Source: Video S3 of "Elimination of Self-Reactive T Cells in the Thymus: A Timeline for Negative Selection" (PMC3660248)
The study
The authors add peptide to living mouse thymic slices to start negative selection in a synchronized group of developing T cells (thymocytes), and follow the cells by two-photon microscopy and flow cytometry.

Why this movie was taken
It examines how thymocyte behaviour relates to T cell receptor signalling. Purified CD4+CD8+ thymocytes carrying the transgenic F5 receptor were loaded with the calcium dye Indo-1 LR and overlaid on wild-type thymic slices. Red is Ca2+-bound dye, green is Ca2+-free dye; a higher red-to-green ratio means higher intracellular calcium. The F5-specific peptide (NP, 1 µM) was added to the perfusion medium during imaging; tubing delays its arrival by 2–3 min. A title card comes first, then two movie parts. White lines are cell tracks. In the second part, a graph on the right plots one cell's corrected Ca2+ ratio (red) and speed over 150 s intervals (blue); the arrow marks peptide addition. Volumes were scanned every 30 s. Scale bar 10 µm.

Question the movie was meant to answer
What do intracellular calcium and movement of F5 thymocytes look like before and after the peptide is added, and are the two related?

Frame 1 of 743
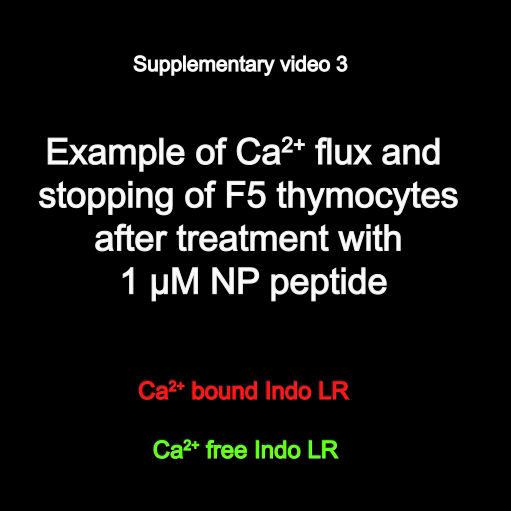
F5 thymocytes at the CD4+CD8+ stage are immature T cells whose survival depends on how strongly their receptor engages peptide–MHC on surrounding thymic cells. In other thymic slice studies, such cells crawl through the cortex, scanning epithelial and dendritic cells; weak engagement supports positive selection, whereas strong engagement leads to negative selection and death. The F5 receptor recognises NP peptide on the class I molecule H-2Db, so perfused peptide should load onto MHC of the slice's own cells and turn them into strong agonist presenters.

Receptor triggering is known to activate PLCγ, whose product IP3 releases calcium from the ER; store depletion then opens CRAC channels at the plasma membrane, sustaining the rise. Elevated calcium can in turn halt migration, probably by altering myosin and the cytoskeleton, which would hold the thymocyte against its presenting cell and prolong signalling. Indo-1 LR reports this as a shift from its Ca2+-free to its Ca2+-bound form, while tracks report motility.

No cell is visible yet: the opening card only names the 1 µM NP treatment and the two dye forms. It announces calcium flux and stopping, but resting calcium, baseline crawling and the order of the two responses remain to be seen.

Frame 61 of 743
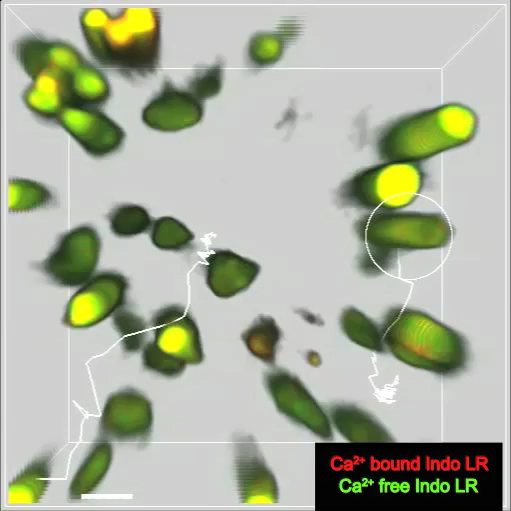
Most F5 thymocytes appear to be in a resting calcium state: Ca2+-free Indo-1 dominates in nearly all of them, as expected if ER stores are full, CRAC channels are mostly closed and the wild-type slice offers no strong F5 ligand. A small, ragged cell with fragments beside it has a higher bound share, probably from damage or death rather than receptor signalling. The brightest caps are high in both dye forms, mostly where cells meet the volume's edge, so they need not mean high calcium.

The white tracks appear to preview whole journeys. Each joins a path of tens of micrometres to a tangle only a few micrometres across, so the same thymocyte can both crawl and be confined. The circled cell, still low in calcium, covers one end of its track, while the visible tangle lies at the far end, so lasting confinement probably lies ahead. Whether calcium rises with that arrest cannot yet be judged. Cell elongation partly reflects axial blur and perspective, so it is weak evidence of migratory polarity.

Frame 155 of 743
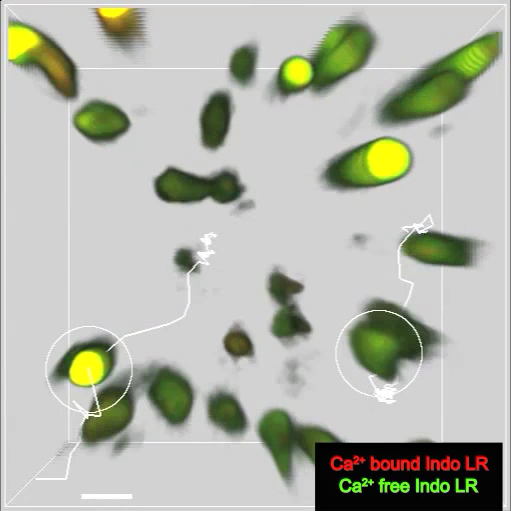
The F5 thymocytes are still in a scanning state: most crawl, Ca2+-free Indo-1 predominates, and neither calcium nor arrest has locked on. The circled cell on the right first lingers for about 7 min within a few micrometres, and its bound share rises slightly. It then leaves, and over about 5 min it travels roughly 25 µm in projection to the edge of its final tangle, while its bound share falls below the starting level. A pause with slightly raised calcium can therefore reverse before any peptide is present. In mature T cells, spontaneous calcium entry through Orai1, the CRAC channel pore, also coincides with brief pauses without specific antigen (PMC5747518), so the same may happen here, though this rise is small.

Several neighbours show a higher bound share for a moment and then lose it, perhaps similar brief receptor-driven or cell-intrinsic calcium signals, though depth and dye noise could mimic this. The small ragged cell keeps its raised share and hardly moves, consistent with damage, though sustained signalling is not excluded. A second tracked thymocyte has begun crawling on the left; its cap is saturated, but its rim stays mainly Ca2+-free.

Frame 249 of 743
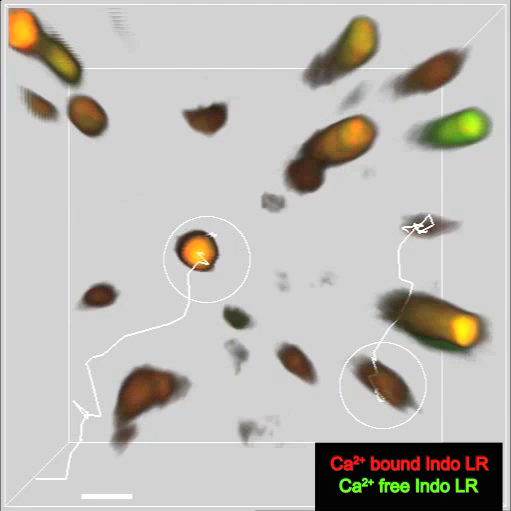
The F5 thymocytes have now received strong receptor signals almost in unison. They are still low in calcium when the peptide label appears; about a minute later most switch to mainly Ca2+-bound Indo-1 within one or two 30 s volumes. Such synchrony suggests NP was presented throughout the slice, so cells needed little searching to find it. The raised share persists, as expected if CRAC entry follows store release, though several cells show a partial fall, perhaps from calcium clearance or weaker influx. A few cells stay low in calcium, arguing against a shift in imaging; one keeps moving at the upper right, perhaps without enough ligand contact or with poor receptor signalling.

Arrest accompanies the rise, but in neither tracked cell does it clearly follow it. The left tracked cell covers roughly 30 µm in projection and slows at its tangle as the label appears. Its rim stays mainly Ca2+-free for about another minute, while neighbours have already switched, and only then becomes Ca2+-bound; later it shifts just a few micrometres. The right tracked cell settles more than 2 min before its own rise and before the label. Calcium therefore probably did not start that pause, but may have turned a reversible pause into a lasting one. Earlier receptor or adhesion signals could have slowed the left cell.

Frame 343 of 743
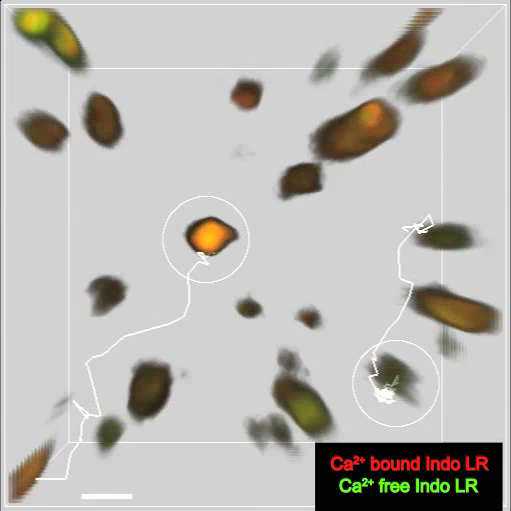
The F5 thymocytes stay largely arrested while their calcium responses diverge, so holding a cell in place does not seem to need uniformly high calcium. The left tracked cell keeps a strong Ca2+-bound signal and shifts only a few micrometres, as expected if continued receptor engagement keeps CRAC channels open. The right tracked cell loses bound share early, partly regains it, then falls again, yet remains in its tangle. It is now dim, so its last ratio is less secure.

Several untracked cells, including the large one at the lower left and the one beside the start of the right track, also drift back toward Ca2+-free Indo-1 without leaving. Pumping by PMCA and SERCA, CRAC inactivation or receptor down-regulation could lower calcium, while adhesion to the presenting cell may preserve arrest. Dye loss could contribute, but neighbours that stay high argue against a uniform artefact. The calcium-low mover at the upper right has left the volume, consistent with unsignalled cells continuing to crawl.

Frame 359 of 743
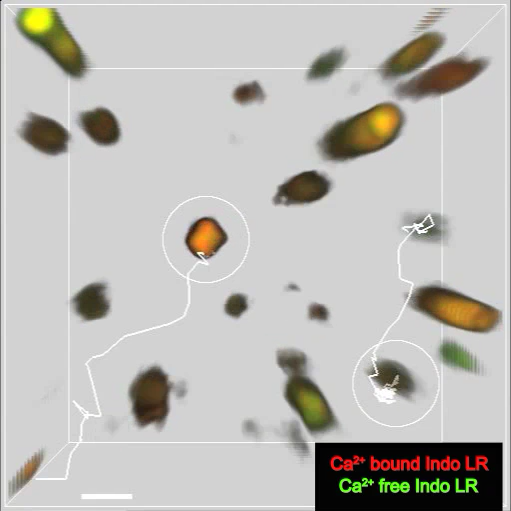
The F5 thymocytes remain mostly arrested, while individual cells adjust their calcium separately. The left tracked cell holds a strong Ca2+-bound signal and scarcely shifts, consistent with continued receptor engagement and CRAC entry. The right tracked cell also stays in its tangle, still dim and much lower in calcium, so the same confinement persists at two very different calcium levels.

Among the neighbours, the large cell at the upper right and, at the end, one beside it move toward Ca2+-free Indo-1 while staying in place. The large lower-left thymocyte instead regains some bound share, so the decline I noted there was not one-way. Such divergence probably reflects each cell's balance between CRAC influx and PMCA or SERCA clearance, though dim signal limits small comparisons.

One calcium-low cell fades out near the left track, and another appears at the right edge. They could be unsignalled cells crossing the volume, but their paths are too incomplete to establish crawling.

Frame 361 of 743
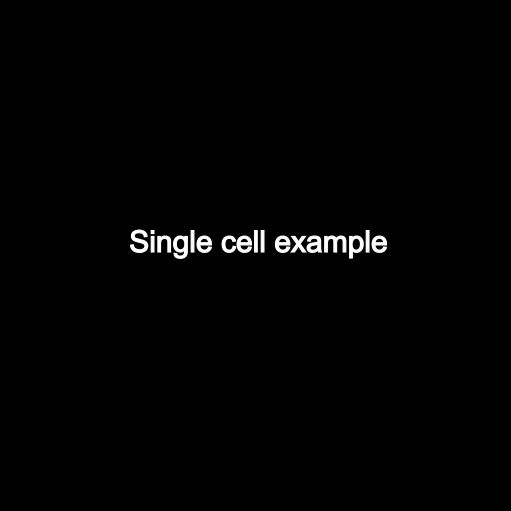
No thymocyte is visible here: the population view ends with the left tracked cell calcium-high and the right one calcium-low, both still confined, and a card introduces a single-cell example. The break is editorial and says nothing about the cells' later fate.

One cell followed through peptide arrival can test what the group left open. If receptor-driven calcium entry stops the motor machinery, calcium should rise before or with the loss of speed; if adhesion to a presenting cell comes first, slowing could lead. Arrest that outlasts a calcium fall would suggest that other receptor signals or integrin adhesion help hold the cell. Because speed is calculated over 150 s, the graph will blur the order of changes closer together than that, and one cell cannot by itself establish cause.

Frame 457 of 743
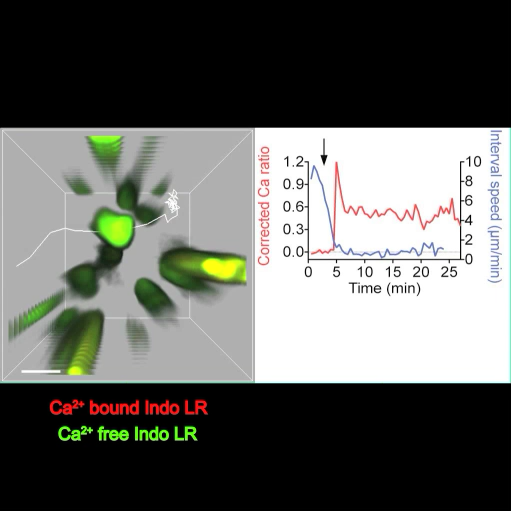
The tracked F5 thymocyte is still scanning: it covers well over 20 µm along a nearly straight path with Ca2+-free Indo-1 dominant, as expected for a polarised cell whose motor is not being stopped by strong receptor signals.

The graph already shows what follows. Calcium stays near baseline until about 4.5 min, spikes within about 30 s, roughly 2 min after peptide addition and so close to the expected arrival, then falls to about half its peak and persists beyond 20 min. The spike probably combines ER release with CRAC opening, and the plateau reflects influx balanced by clearance.

Speed falls from over 9 to under 2 µm/min by about 5 min. The decline begins before the spike, and even before the arrow, but this need not mean arrest came first: the speed curve ends about 3 min before calcium, so each value probably averages the 150 s ahead. An abrupt stop near the spike would then look like early slowing, so the two appear tightly linked, but cause remains unresolved.

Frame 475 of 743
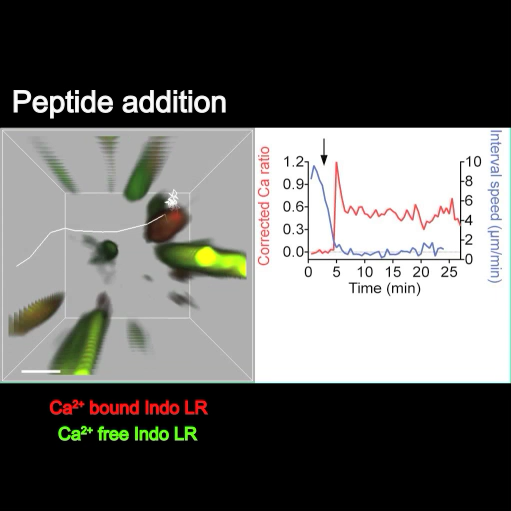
The tracked F5 thymocyte has just received its strong receptor signal, and the signal meets a cell that was still crawling. After the peptide label appears it advances several more micrometres with Ca2+-free Indo-1 dominant, reaches the edge of its future tangle, and only then switches to mainly Ca2+-bound dye. Its free-dye signal collapses at the same time, as expected if PLCγ–IP3 signalling has emptied ER stores and CRAC channels are opening. This supports my guess that the graph's early slowing mostly reflects averaging over the coming arrest: calcium rises about where the path becomes confined, although 30 s sampling cannot say which change came first.

The cell at the lower left edge also gains bound share, whereas the large lower cell and the small, ragged central one remain mostly calcium-free. Neighbours may therefore respond at different times, probably because local peptide loading, MHC contact or receptor responsiveness differs, though saturated cells cannot be compared reliably.

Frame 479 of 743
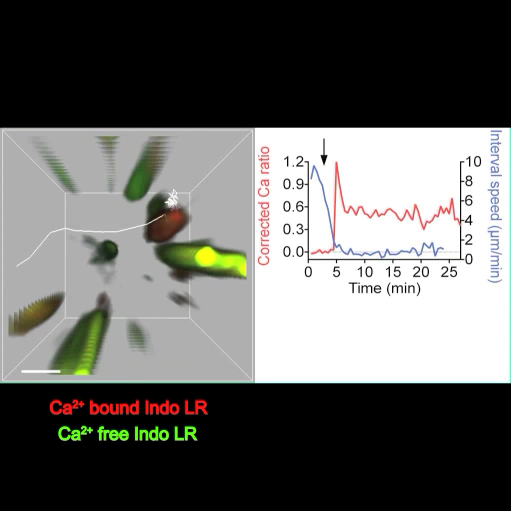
The F5 thymocytes show no new response here: every cell keeps its position and dye balance, and only the peptide label disappears. With volumes taken every 30 s, this is most likely the same time point held on screen, so it cannot count as evidence of sustained calcium or completed arrest.

The held view does sharpen one comparison. The tracked cell is mainly Ca2+-bound, while a cell overlapping its upper side and the large one just below it remain largely Ca2+-free. Peptide has probably reached all three, so this first response seems to depend on each cell's own receptor contacts rather than on a calcium change shared by the tissue, although overlap in this projection does not prove that they touch. The tracked cell's brighter bound-dye patch near its tangle need not mark a contact site, since calcium usually spreads through so small a cell within seconds and thickness or depth could produce it.

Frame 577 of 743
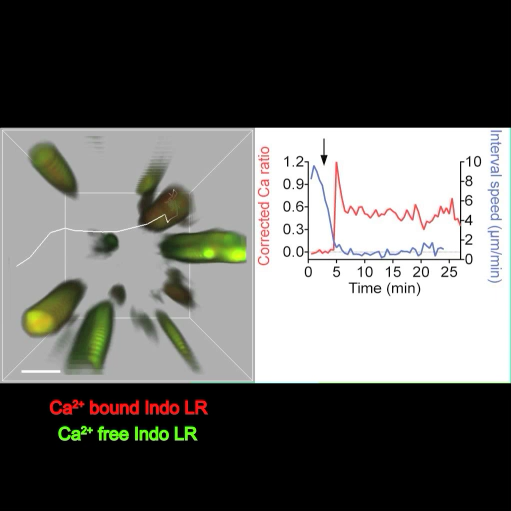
The strong receptor response spreads to further F5 thymocytes, while the tracked cell passes from its calcium spike into a sustained, lower phase and remains arrested. In the very next volume, 30 s after the tracked cell, the cell overlapping its upper side and another just above both become mainly Ca2+-bound. Cells therefore differ by at least half a minute in when they respond, probably through local peptide loading or receptor contact, as well as in whether they respond.

The tracked cell shifts a few micrometres into its tangle, with a short zigzag just before it, and then stays there. Ca2+-free Indo-1 partly returns, but the bound share remains well above its crawling level, matching the plotted plateau at roughly half the peak. The initial ER release has probably subsided, leaving CRAC entry partly balanced by PMCA and SERCA. Arrest therefore does not need peak calcium, although this cell cannot show whether it would outlast a full return to baseline.

The lower-left thymocyte also holds its place as its bound share falls, then partly recovers, suggesting fluctuating influx or clearance, although its bright cap is unreliable. The large lower and right-hand cells remain mainly Ca2+-free yet scarcely move, so low calcium does not guarantee crawling. A calcium-low cell briefly appears at the left edge, perhaps an unsignalled cell still migrating.

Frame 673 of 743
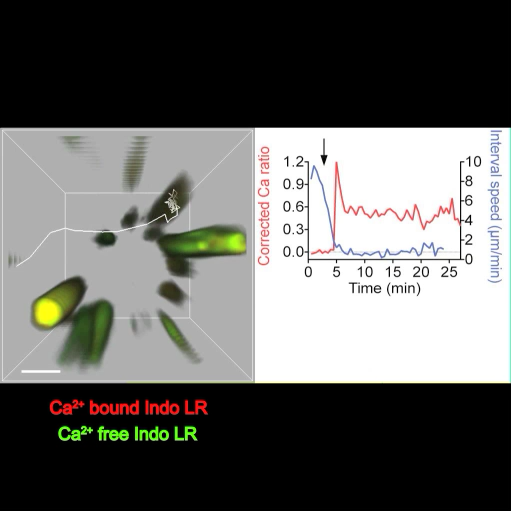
The tracked F5 thymocyte stays arrested under a modest, sustained calcium signal, as expected if a long-lived receptor contact keeps some CRAC channels open. Its new steps only thicken the same few-micrometre tangle, and its bound share remains above the crawling level, though the cell is now dim. The graph adds a weak inverse link: calcium dips to about 0.3 near 20 min, close to a brief speed rise above 1 µm/min, perhaps because partly relieved calcium inhibition lets the motor restart. The change is small, however, and speed averaging blurs its order.

A thymocyte at the upper left shows how uneven the plateau can be. Its bound share rises, dips for about a minute and rises again, perhaps as CRAC influx and clearance alternate. Meanwhile it drifts only several micrometres over about 6 min, near 1 µm/min, and fades at the volume's edge. That is much slower than crawling before peptide, so fluctuating calcium and near-arrest coexist here too. A second, more Ca2+-free cell emerges beside it, however, so overlap or a mix-up between them could explain part of the change. The large right-hand cell changes outline but remains mainly Ca2+-free and in place, again showing that low calcium need not mean crawling.

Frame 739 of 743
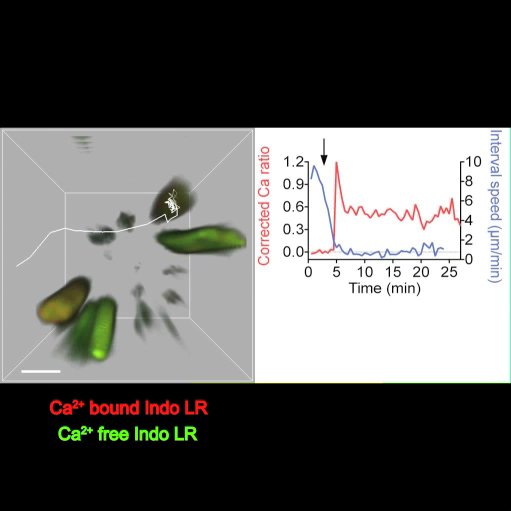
The tracked F5 thymocyte ends the sequence still arrested, more than 20 min after its spike. Its latest steps only fill in the same tangle, and though dim, it keeps a raised bound share. That fits receptor contact continuing to drive modest CRAC entry, with integrin adhesion probably helping to hold the cell.

The lower-left thymocyte also stays put, and when its cap is not saturated it shows substantial Ca2+-bound Indo-1, so at those moments its calcium is probably raised. The large lower and right-hand cells remain mainly Ca2+-free and equally still, perhaps held by adhesion or confinement, or simply less fit. Several small central and right-hand cells become faint and ragged, but depth drift or dye loss could cause this, so it does not show death.

Calcium and movement are therefore linked in this cell: low calcium with fast crawling, then raised calcium with arrest. The neighbours show the link is not absolute, and its causal order is untested. Negative selection's death phase is known to take hours and lies beyond this movie.

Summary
F5 thymocytes crawl while testing peptide–MHC on thymic cells. Strong receptor engagement is known to release ER calcium and open CRAC channels; raised calcium can restrain migration, and switching on CRAC channels with light is enough to arrest mature T cells (PMC7051981).

In the first part (frames 61–155), most cells kept Indo-1 mainly Ca2+-free, and both tracked cells crawled. About a minute after the peptide label, most switched to mainly Ca2+-bound dye almost together (by frame 249), probably because NP loaded onto MHC throughout the slice. Both tracked cells then stayed confined while their calcium diverged (frames 343–359).

In the second part, the followed cell crawled at over 9 µm/min. The graph places peptide addition near 2.8 min; the on-screen label comes about a minute later. Calcium spiked between 4.5 and 5 min, close to the expected arrival, reaching about 1.2, then stayed near 0.5 beyond 25 min. Speed fell below 2 µm/min by about 5 min and stayed low to the end of its curve, near 24 min. CRAC entry balanced by pumping probably explains the plateau, and adhesion probably helps hold the cell. No death was shown; in thymic slices, caspase-3 activation takes 1–2 h and cell loss about 3 h (PMC7609743).

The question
The movie answers partly. It describes before and after clearly: low calcium with crawling (frames 61, 155, 457), then raised calcium with confinement (frames 249, 475–479, 577–739). In the single cell, the two changes coincide closely: it still moved about 7 µm in the last low-calcium volume step, so the graph's earlier slowing mostly comes from averaging speed over the following 150 s.

The relationship is not absolute. The right tracked cell settled more than 2 min before its calcium rose and stayed after it fell (frames 249–359); the left slowed about a minute before its own rise (frame 249). Some calcium-low neighbours barely moved (frames 577–739). Cause and order remain open, because volumes come every 30 s. These are chosen examples, with no calcium block or non-responding receptor in this movie. In the companion Video S2, however, F5 thymocytes slowed after peptide while OT-I thymocytes in the same slice kept moving, which supports a receptor-specific arrest.

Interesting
First, arrest outlasted high calcium in the right tracked cell (frames 343–359). In a T cell line, LFA-1-dependent adhesion grows as calcium returns to baseline (PMC7051981), so adhesion may hold a cell once stopped. Confidence is moderate, because the cell dimmed. Blocking CRAC channels or LFA-1 after arrest, and scoring restarts, would test this.

Second, neighbours differed. Two cells beside the responding thymocyte switched one volume after it (frame 577), while others stayed mainly Ca2+-free throughout (frames 479, 739). The latter may lack ligand contact, express little receptor or be unhealthy. The difference is fairly secure where dye is not saturated; its cause is unknown. Labelling presenting cells, receptor and viability, and adding ionomycin at the end, would separate these.

Third, the right tracked cell lingered with slightly raised calcium before peptide, then lost it as it crawled away, and several neighbours showed brief rises (frame 155). Mature T cells pause during spontaneous Orai1 signals (PMC5747518), so signal duration or strength may set whether a thymocyte pauses or stays stopped. Confidence is low, given depth and noise. Faster imaging with a ratiometric genetic sensor, MHC-deficient slices and graded peptide doses would test it.

